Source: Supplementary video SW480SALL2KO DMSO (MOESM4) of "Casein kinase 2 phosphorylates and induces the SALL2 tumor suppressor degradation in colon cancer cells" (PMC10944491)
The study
The authors examine the transcription factor SALL2 and the protein kinase CK2 in human cancer cells. They compare SW480 colorectal cancer cells with normal SALL2 and cells in which SALL2 was knocked out by CRISPR/Cas9, with or without the CK2 inhibitor Silmitasertib (25 µM).

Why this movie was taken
It is the vehicle control (DMSO, no inhibitor) for the SALL2-knockout cells in a live cell-death assay. Single panel: transmitted-light image in grey, with Sytox Green (30 nM) in green, a dye used to count dead cells. Taken on an IncuCyte S3 with a 20x objective, one image per hour for 24 h; the printed clock runs from 0d 0h 0m to 1d 0h 0m. Scale bar 200 µm; field 0.88 x 0.65 mm.

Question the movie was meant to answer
Over 24 h in vehicle alone, what do SALL2-knockout cells look like, do their number, shape or contents change, and how does the green signal behave?

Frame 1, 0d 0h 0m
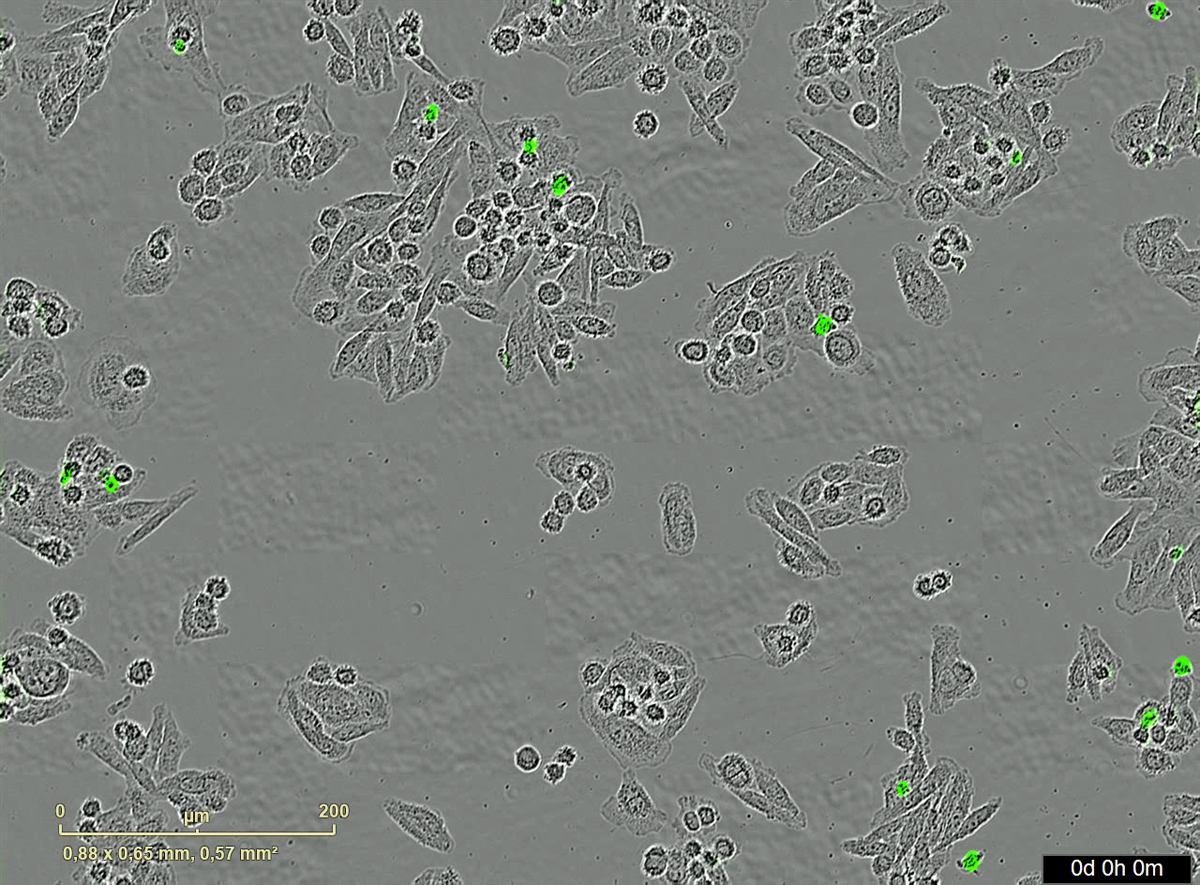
These SW480 colorectal cancer cells lack SALL2, a zinc-finger transcription factor, but their CK2, a kinase that generally supports survival and growth, has not been inhibited. The movie therefore gives the baseline for how knockout cells spread, divide and die in vehicle alone, against which Silmitasertib can be judged. In other work on colorectal cancer lines, this inhibitor has been reported to fill cells with large vacuoles, so cell contents matter as well as death.

At the start the culture is subconfluent and mostly viable. Cells adhere to one another in flat islands separated by bare substrate, with spindle-shaped cells and thin spread margins at many edges. Numerous rounded, refractile cells sit on or beside the islands. SW480 is known to mix flat and loosely attached round cells, so rounding alone does not mean death; some may be in mitosis, but chromosomes cannot be resolved here. Cytoplasm looks granular, without obvious widespread large clear vacuoles.

Sytox Green enters only cells whose plasma membrane has failed, then brightens on binding DNA. Only a scattered minority are labelled, many of them compact bodies within or on islands, probably background death from before imaging. Most rounded cells exclude the dye, so their membranes are still intact.

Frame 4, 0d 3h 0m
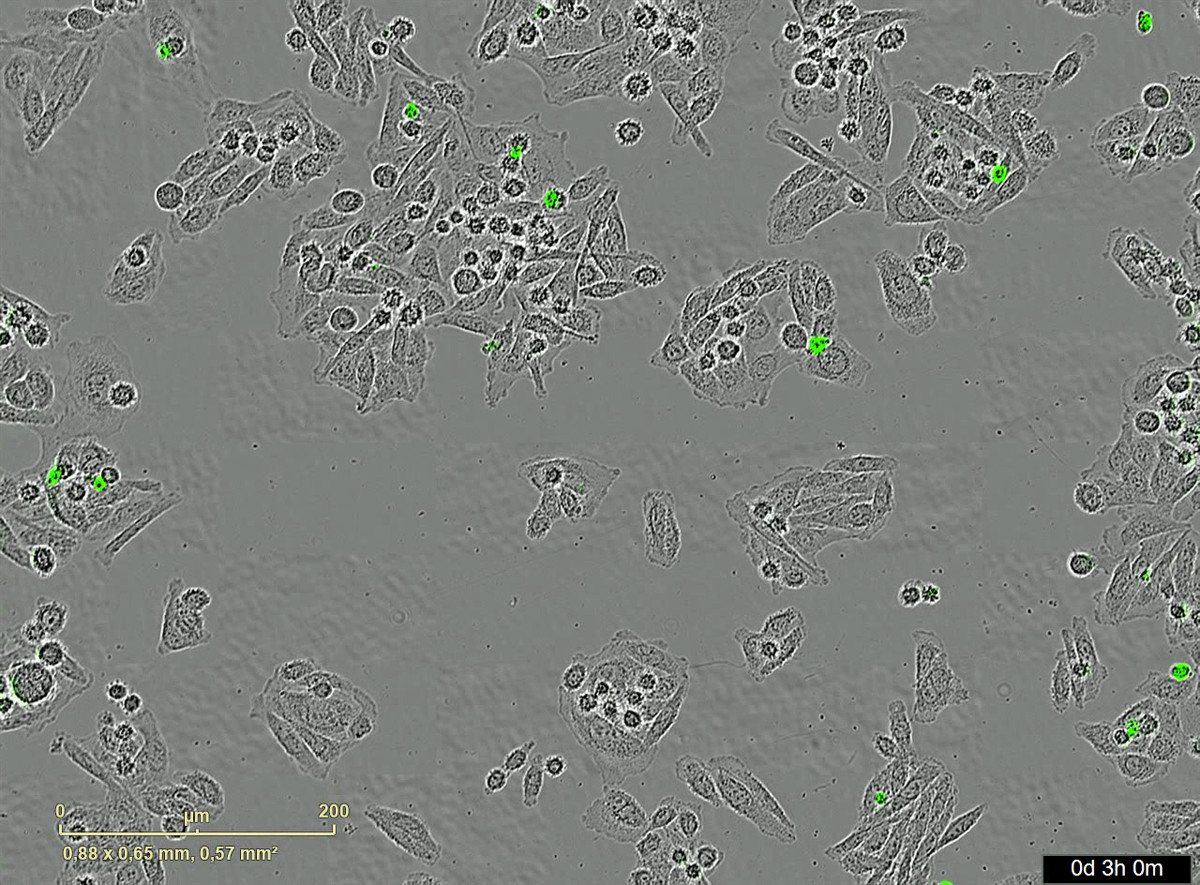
The knockout cells are still attaching, spreading and dividing, as expected of a healthy vehicle culture. Over three hours several islands flatten: in the island just beside the largest one, edge cells that were rounded extend thin lamellae, and the small group below them broadens into a spread sheet. This outgrowth is probably driven by actin polymerisation and new substrate adhesions.

At least some rounding is mitotic, supporting the earlier suspicion. In a loose trio on bare substrate, the largest round cell is replaced within the first hour by two smaller ones, and cells of that group then begin to elongate as they re-attach. Elsewhere, fresh smooth spheres appear in islands as others disappear, which fits cells entering and leaving division, though chromosomes are not visible.

Sytox Green stays mostly on the same compact bodies, with only a few weak new spots, so membrane failure remains rare. Many small refractile cells persist on the islands, unlabelled. The spread cells remain granular, without widespread vacuoles.

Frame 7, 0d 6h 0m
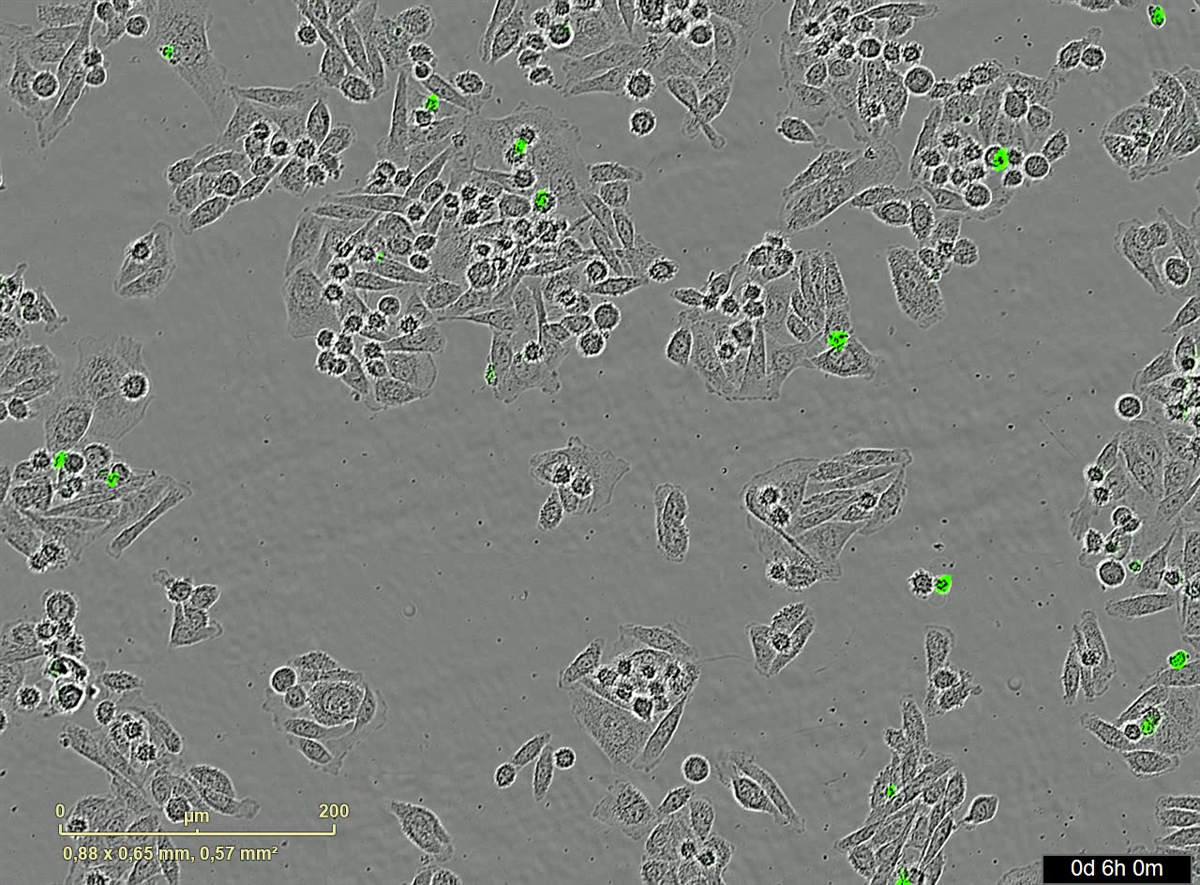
The knockout cells keep cycling, so losing SALL2 does not stop proliferation in vehicle. In the island of elongated cells right of the field's centre, a flat cell becomes a smooth sphere by 4 h and is replaced by two smaller, rough-surfaced cells by 5 h; by 6 h only one is still clearly round, so re-spreading has probably begun. In a spread triangular pair toward the lower right, one cell is flat at 4 h, a sphere about 25 µm across at 5 h and two cells at 6 h, one already broadening; a sphere on the right-hand island's margin also splits into two. Such rounding probably reflects adhesion loss, cortical tension and osmotic swelling in mitosis, then re-adhesion.

The very large sphere at the lower left is replaced by several smaller, irregular bodies by 6 h, perhaps an abnormal division of a polyploid cell, although fragmentation is possible.

Death remains sporadic. In an isolated pair, one cell goes from faint to strong Sytox labelling by 5 h as its membrane fails, and a pale balloon stands beside it in the same hour, so ballooning probably accompanies rupture. Its partner stays unlabelled. In the upper-right island a larger, strongly labelled body also appears by 5 h. Widespread vacuolation is still absent.

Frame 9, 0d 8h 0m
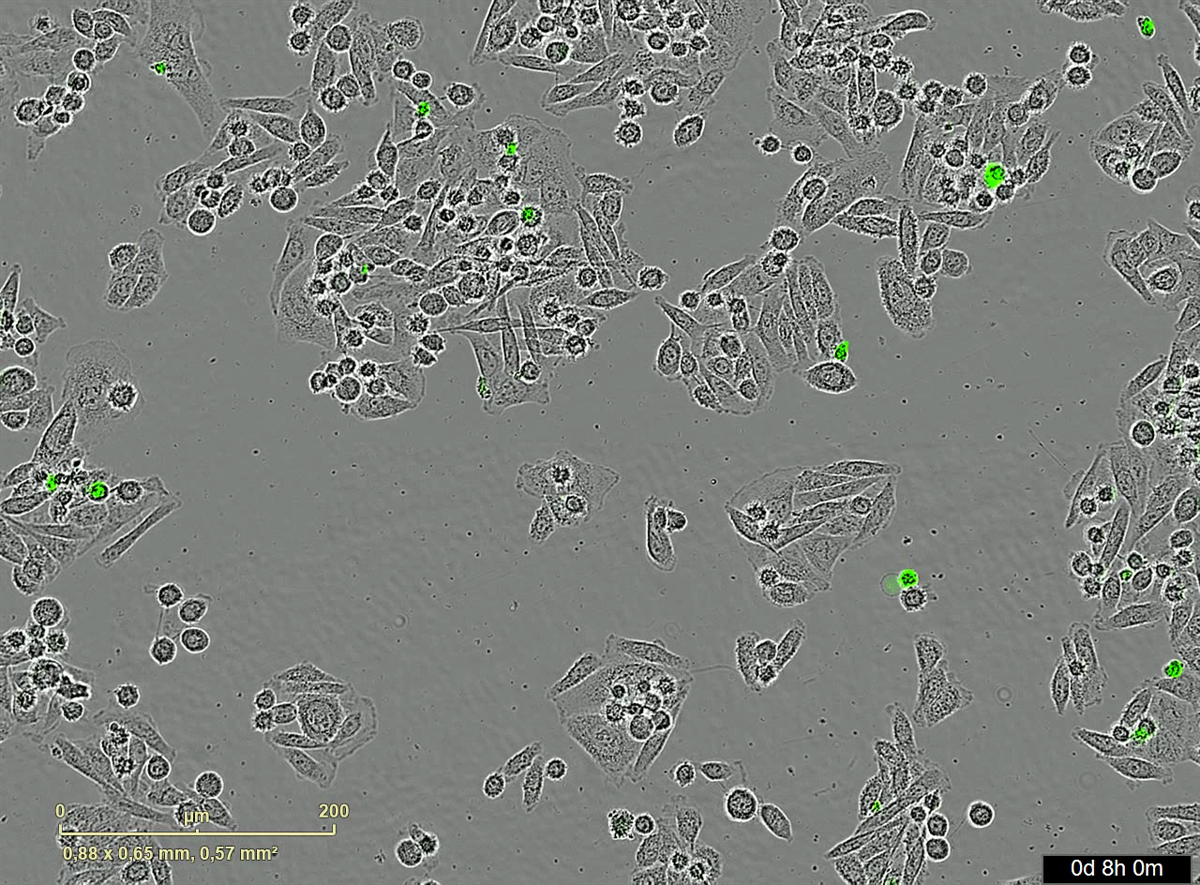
The knockout cells continue to move through division asynchronously, with flat neighbours becoming spheres at different times. In the triangular pair toward the lower right, the two daughters seen at 6 h are flat again by 7 h, so rounding, division and re-spreading took about three hours. In the pair just below the field's centre, the upper cell rounds by 7 h and gives way to two smaller bodies by 8 h. An isolated spindle-shaped pair near the lower edge rounds one cell at a time: the first is a sphere at 7 h and small rough bodies at 8 h, when its partner is a sphere. Below the lower central island, a sphere is replaced by two cells, one already elongating, while an adjacent flat cell rounds.

A small attached cluster at lower left separates into four round cells, two joined by a thin strand, perhaps a retraction fibre, so they are loosely anchored.

Death can begin from a flat cell too. Just below the lower central island, a spread cell collapses by 8 h into a rough, blebbed body with speckled Sytox. The corpse in the isolated pair keeps its balloon, now faintly labelled, perhaps because DNA leaks into it; its neighbour still excludes dye. One body in the left island brightens. Widespread vacuoles are absent.

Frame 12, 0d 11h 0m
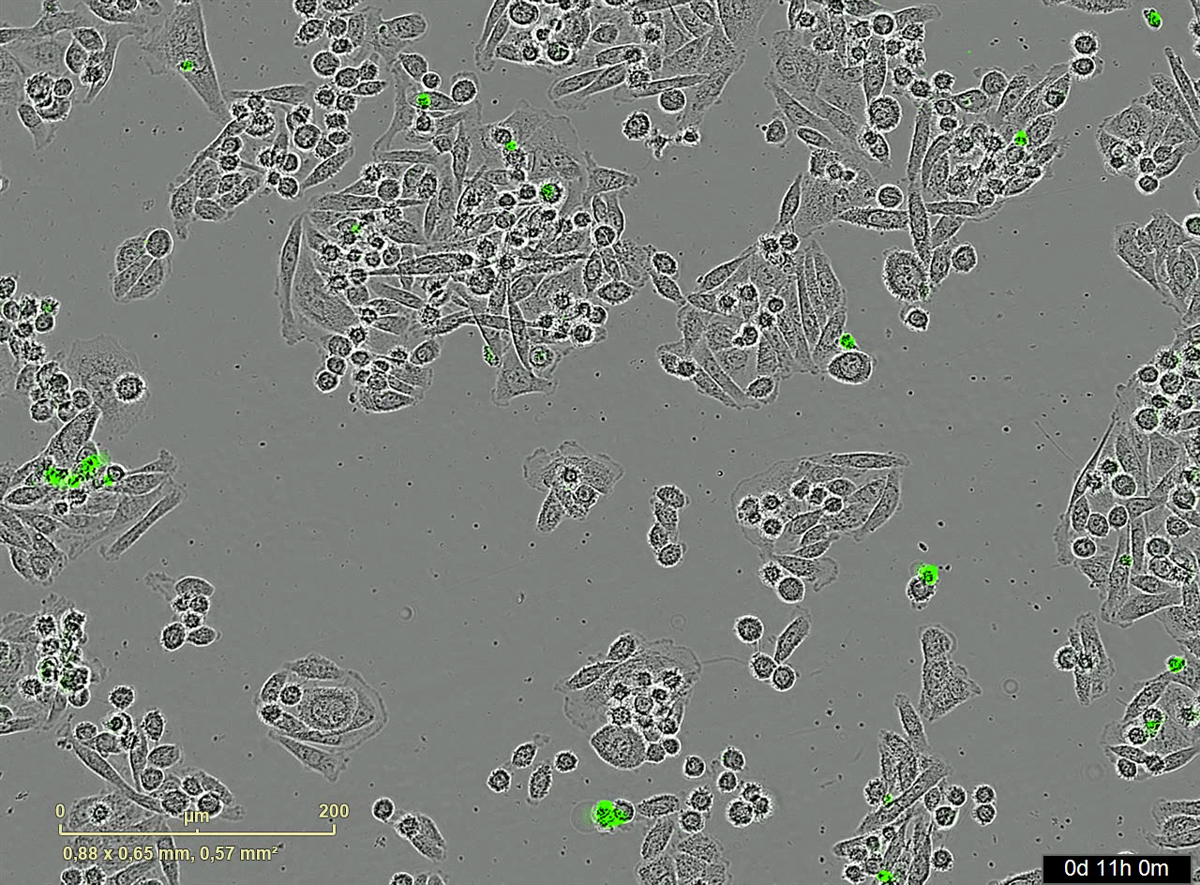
The knockout culture is gaining cells by division, while death stays scattered. Beside the cells below the lower central island, the large sphere, still whole at 10 h, is replaced by smaller round cells, leaving a larger cluster there by 11 h. In the small attached group between the largest island and the lower central one, the lower cell is a sphere at 9 h and two rough cells at 10 h, so the group is a chain of four. In the right-central island, flat cells give way to several round ones, probably mitotic cells and daughters not yet re-spread, although loose attachment could contribute.

One death can be followed. The cell that collapsed below the lower central island is faintly Sytox-labelled at 8–9 h, then bright by 10 h with a pale balloon beside it, which is larger and faintly labelled by 11 h. As in the isolated pair, full leakiness and ballooning arrive within the same hour, possibly as the end of apoptosis.

In the left island, the labelled area more than doubles between 10 and 11 h, so at least one more membrane has probably failed there. In the upper-right island, the large labelled body is gone from its place and a smaller one lies further out; it may have shifted, shrunk or detached, so the signal is not strictly cumulative. Widespread vacuolation remains absent.

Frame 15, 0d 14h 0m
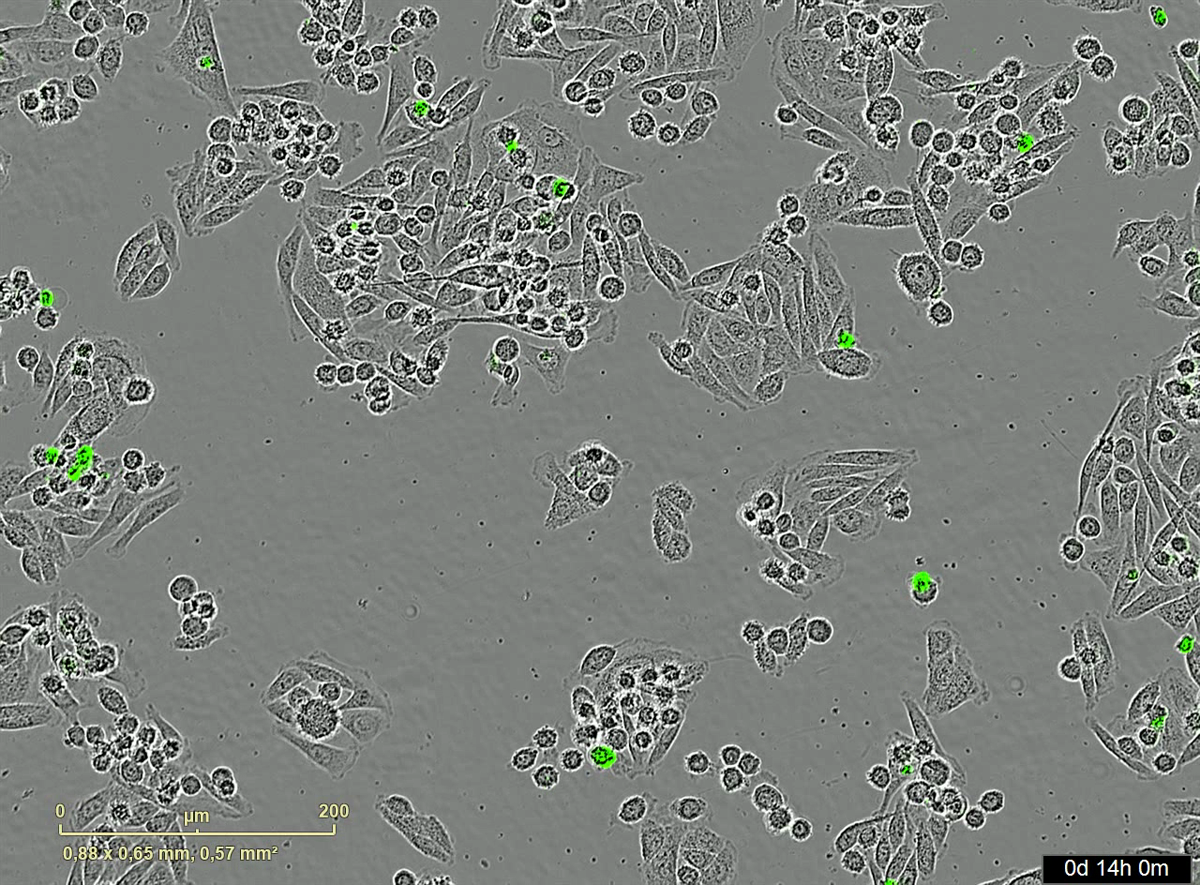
Division and re-spreading still dominate in the knockout cells, and both halves of the cycle are now visible. At the base of the lower central island, a large flat cell rounds into a sphere about 26 µm across by 12 h, holds it at 13 h, and is replaced by smaller cells by 14 h. In the loose group to its right, a sphere present at 11–12 h gives two cells by 13 h, one elongating by 14 h. The chain between the largest and lower central islands flattens into a compact sheet of four, supporting the earlier reading of post-mitotic daughters, probably re-forming substrate and cell–cell adhesions. A small cluster left of the largest island likewise turns a sphere into two cells at 12 h and spread cells by 14 h.

The ballooned corpse shifts against the lower central island by 12 h, so it is loosely anchored; its balloon is only a faint ring then and is gone by 13 h. At the left edge, a faintly labelled cell balloons as it becomes strongly Sytox-positive by 13–14 h, the same pairing as before. Death therefore remains scattered, without widespread vacuolation.

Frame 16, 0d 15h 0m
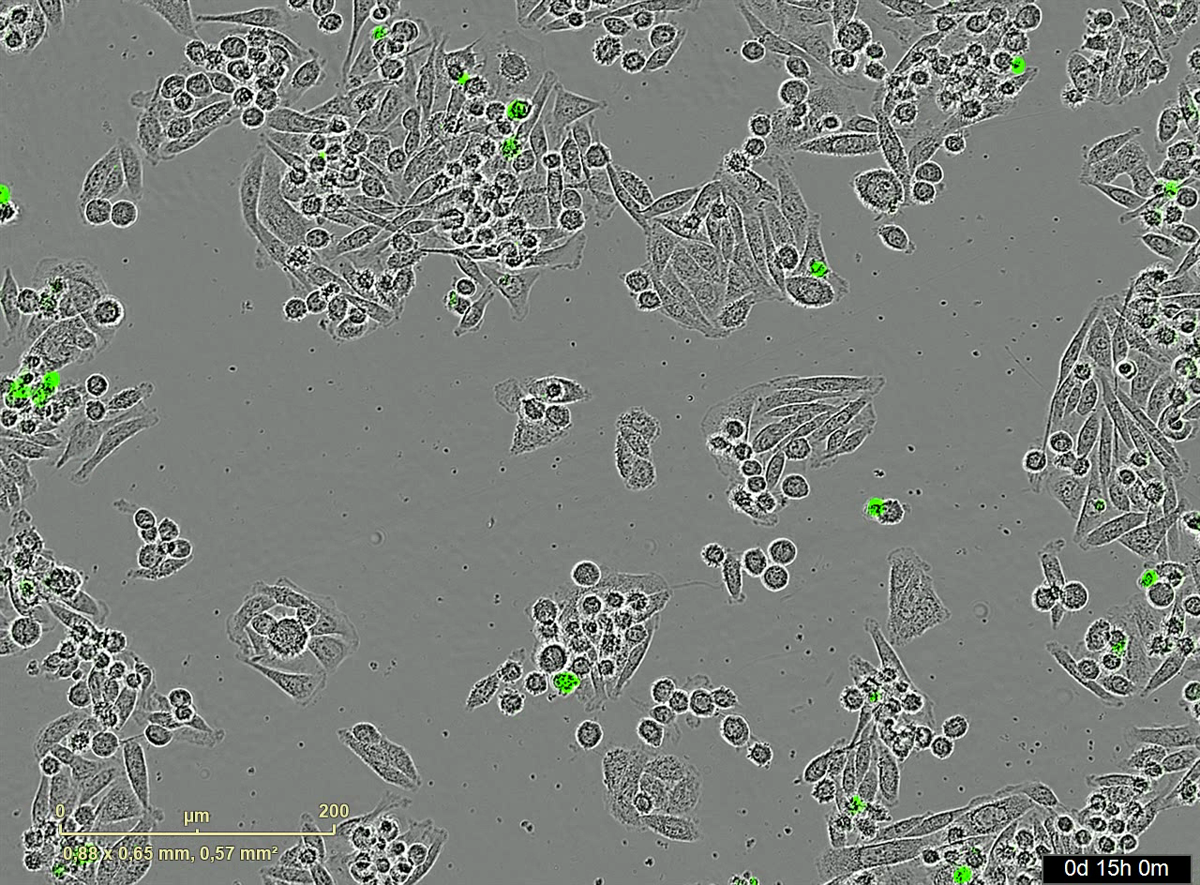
The knockout cells carry on the same asynchronous cycle, some letting go of the substrate while others re-spread. In the small flat island left of the largest one, the two lower cells, which lay flat side by side at 14 h, become two smooth, touching spheres within the hour. Two separate cells have therefore rounded almost together, probably for mitosis. Meanwhile the outermost round cell left of the lower central island elongates, and in the small group above it the uppermost cell flattens into a spindle while two neighbours stay round.

A different kind of rounding happens at the top of the largest island. There, a flat cell with a clear nucleus draws in to a compact, rough-edged body by 15 h without taking up Sytox; this lacks the smooth mitotic outline and may be early death. Lower in that island, a faintly labelled body becomes brighter, so another membrane is probably failing.

The isolated corpse shifts beside its partner, which still excludes dye. Widespread vacuolation remains absent.

The whole field jumps together by about 60 µm, a stage shift rather than migration. Cells newly in view are not growth, and the left-edge corpse is cut by the border, so its balloon cannot be judged.

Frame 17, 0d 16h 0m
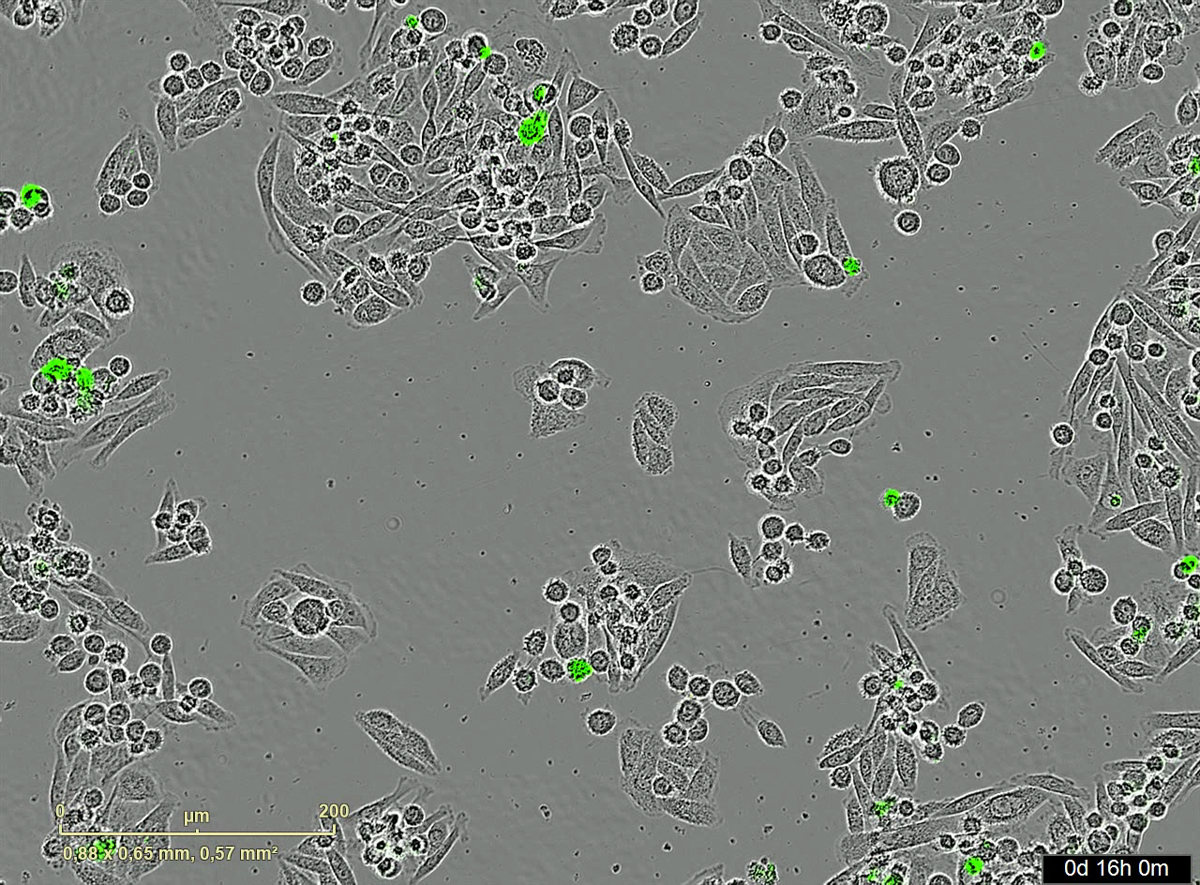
The knockout cells complete more divisions. In the small flat island left of the largest one, the two smooth touching spheres are replaced by four smaller round cells, confirming that two neighbouring cells were in mitosis almost together. They had lain flat side by side since about 7–8 h and may be sisters still in step, though their origin was not clearly seen. Above the lower central island, another sphere gives way to two smaller round bodies, probably also a division.

Re-attachment continues alongside. The loose cluster at lower left now sends out pointed, spread cells where most were round, probably through actin-driven protrusion and new adhesions.

At the top of the largest island, the cell that contracted an hour ago is now a heap of blebs, yet it still excludes Sytox. Blebbing behind a sealed membrane fits apoptosis, although no caspase signal was recorded. Lower in that island, the body that was brightening at 15 h is now a larger, intense Sytox patch, supporting membrane failure and DNA exposure. The isolated corpse's partner still excludes dye. Death remains scattered, and no widespread vacuoles appear. The field has shifted a little again, so new cells at its edges are not growth.

